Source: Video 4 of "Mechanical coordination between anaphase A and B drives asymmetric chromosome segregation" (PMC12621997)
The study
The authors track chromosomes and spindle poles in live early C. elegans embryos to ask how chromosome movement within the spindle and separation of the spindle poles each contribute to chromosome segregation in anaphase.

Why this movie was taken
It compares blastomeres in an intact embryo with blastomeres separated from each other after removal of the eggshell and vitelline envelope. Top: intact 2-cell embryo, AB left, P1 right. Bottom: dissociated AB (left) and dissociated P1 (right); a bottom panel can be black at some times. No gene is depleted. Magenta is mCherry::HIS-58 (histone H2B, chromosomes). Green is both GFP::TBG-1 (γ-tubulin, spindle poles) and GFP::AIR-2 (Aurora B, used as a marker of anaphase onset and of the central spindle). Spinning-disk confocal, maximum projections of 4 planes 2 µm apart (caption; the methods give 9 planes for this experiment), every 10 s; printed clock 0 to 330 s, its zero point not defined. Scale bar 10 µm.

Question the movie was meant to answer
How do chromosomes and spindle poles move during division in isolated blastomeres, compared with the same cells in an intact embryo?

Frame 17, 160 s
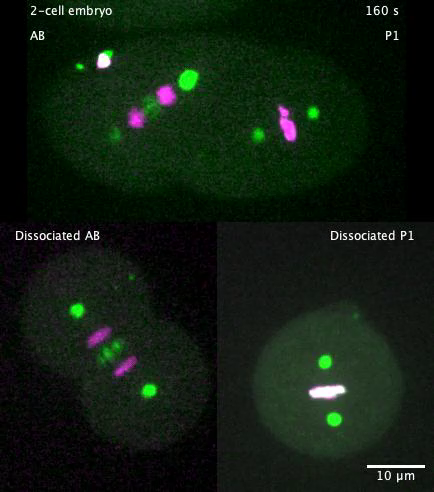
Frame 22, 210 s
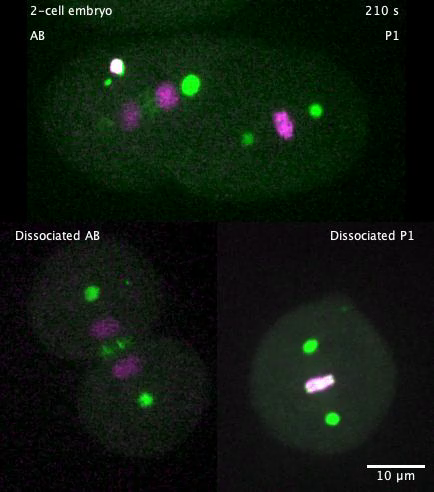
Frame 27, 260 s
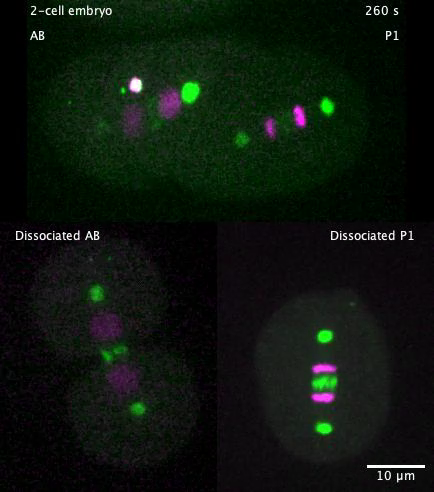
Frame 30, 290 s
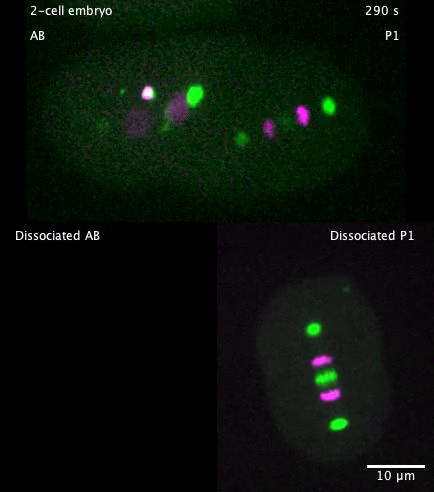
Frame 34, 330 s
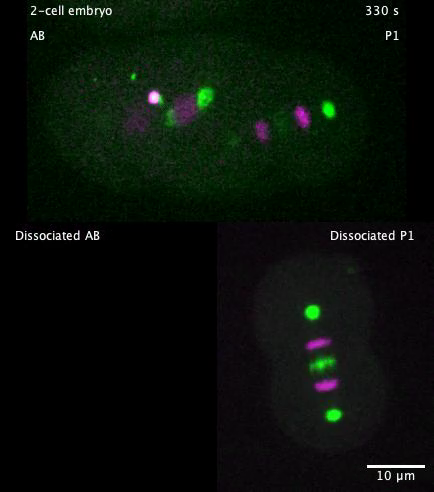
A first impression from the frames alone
Both P1 spindles rock during anaphase, with similar timing; neither AB spindle rocks comparably at its own anaphase onset. Seen in frames (angles read by eye, a few degrees of error): isolated P1's axis goes from about 25° off its starting vertical at 200 s to near 0° at 230 s, about 11° at 240 s, 0° at 260 s, about 14° at 280–290 s, and about 7° at 310 s. Intact P1 follows a similar sequence: about 28° at 200 s, 13° at 220 s, 18° at 240 s, 12° at 250 s, 25° at 270 s, then about 17–19°. Intact AB stays within about 5° from 50 to 100 s, around sister separation. The notes treat the isolated swing as partly whole-cell turning and do not mention rocking in intact P1. Established knowledge: the one-cell embryo's posterior spindle pole rocks in anaphase, driven by cortical dynein pulling on astral microtubules. Inference: the germline cell P1 keeps a high-pulling, oscillation-prone cortex that AB lacks, and this needs neither eggshell nor neighbour. If so, similar elongation in AB and P1 may hide different force balances.

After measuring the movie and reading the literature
P1 spindles wobble briefly in early anaphase; AB's do not
In the one intact and one isolated worm P1 cell filmed, the dividing spindle tips back and forth by about 10-15 degrees in the first minute of anaphase while the two AB spindles do not reverse, but much of the isolated cell's later swing is the whole cell turning, and one cell of each kind with a frame every 10 s cannot show an oscillation.

The tests that would settle this claim cannot be run here: fast 3D imaging, more than one cell of each kind, and weakened cortical pulling in P1. What follows concerns four cells in one movie.

A C. elegans zygote rocks its spindle in anaphase because the cortex pulls hardest on the posterior pole. The first reader proposed that P1, the germline daughter, keeps this even alone, while its sister AB lacks it.

The angles are real: tracked poles reproduce the first reader's numbers, and a chromatin axis agrees after sister separation. In the first minute of anaphase, 2 of 2 P1 spindles and 0 of 2 AB spindles reverse by more than 3 degrees each way; the two reversals in isolated P1 survive correction by a cortical speck. A zygote from another movie shows steps of similar size to intact P1.

Several results go against the wider claim. Before anaphase AB and P1 do not differ. In isolated P1 the corrected reversals are only two and end early; from 240 s the spindle mostly turns with the cell (r=0.81, slope 1.18, nine steps). The 'similar timing' comes from cueing: both P1 panels separate at frame 23, and their angle changes do not correlate from onset. Isolated AB also swings 19 degrees and 16 back, though slowly, and intact AB turns more than 40 degrees late in division, as published for AB. Intact P1's anterior pole leaves focus, so z-tilt contributes.

One further sight favours uneven pulling. The isolated P1 pole farther from the speck is wider sideways than its partner in 7 of 7 frames at every threshold (about 1.6 against 1.2). Intact P1's posterior pole does this more weakly; AB poles are nearly equal. In the zygote, pole flattening and oscillation fall together when LIN-5 pulling is weakened. That this links them in P1, and that the speck marks anterior, is inference.

So a brief wobble is seen; oscillation is not shown, since one realignment followed by damped jitter fits almost as well at a frame every 10 s. Cause is untested.

The paper reports no AB or P1 spindle angle in the text read; Fig. 5G plots chromosome displacement and Fig. S3D,E aligns kymographs on the poles. The nearest paper, PMC5053539, covers zygote oscillation, pole flattening and P1 spindle rotation. What remains new is one isolated P1 showing brief wobble and a flattened far pole: an expected extension of known biology, modestly interesting.

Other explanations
(1) Whole-cell turning of a free cell: explains most of 240-330 s in isolated P1 (r=0.81, slope 1.18), not 200-260 s. Certain as a part, about 20% as the whole.
(2) One spindle realignment around onset (isolated P1 25 to 1.5 deg; intact 27 to 14 deg) followed by damped jitter rather than oscillation. Two corrected reversals cannot exclude it; about 45%, compatible with pulling.
(3) Z-motion or focus: plausible in intact P1 (length dip, dimming pole), not in isolated P1. About 20% as the sole cause in intact P1.
(4) Cell-to-cell variation with no general P1/AB difference: n=2 against 2, and the classes do not differ before anaphase. About 30%.
(5) AB's own turning is furrow- or flow-driven: intact AB's turn comes late, consistent with published AB skew. Likely, and not evidence about rocking.

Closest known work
Nearest: PMC5053539 (passages opened): LIN-5 phosphorylation supports zygote pole oscillation, posterior-pole flattening and P1 spindle rotation. Same machinery and two of the same readouts; differs in that P1 anaphase rocking, P1 pole flattening and isolated P1 are not in the passages read.
PMC2686839 (passages opened): zygote posterior centrosome rocking, 18.4% of egg width, 7.1% in ppk-1(RNAi). Zygote only in the passages.
PMC6214656 (passages opened): P1 spindle fails to rotate in gpr-1/2(RNAi); local LIN-5 recruitment reorients AB and P1 spindles. Orientation, not wobble.
PMC7394549 (passages opened): chiral flow and spindle skew in AB-lineage, not P/EMS, divisions. Slow turning, opposite lineage bias.
PMC11194556 (passages opened): ring-driven rotation of the whole 2-cell embryo.
PMC13170641 (passages opened): PAR cycles in germline blastomeres; P1 isolated and allowed to divide; no spindle wobble in the passages.
PMC13448692 (keyword search): lineage-resolved spindle dynamics; no match outside the references.
Left as new: a brief early-anaphase wobble and far-pole flattening in one isolated P1.

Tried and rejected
Intact/isolated P1 correlation as shared timing: none from onset. Metaphase reversals as a P1/AB difference: none. Cell-outline tilt as body reference: the outline elongates along the spindle, so the speck was used. Chromatin axis before separation: scatters. Isolated-AB speck after about 200 s: lost. spd-1(RNAi) panel of media-3: segmentation unreliable. Needed but impossible here: 1 s imaging, 3D tracking, more cells, gpr-1/2 or lin-5 depletion in P1.

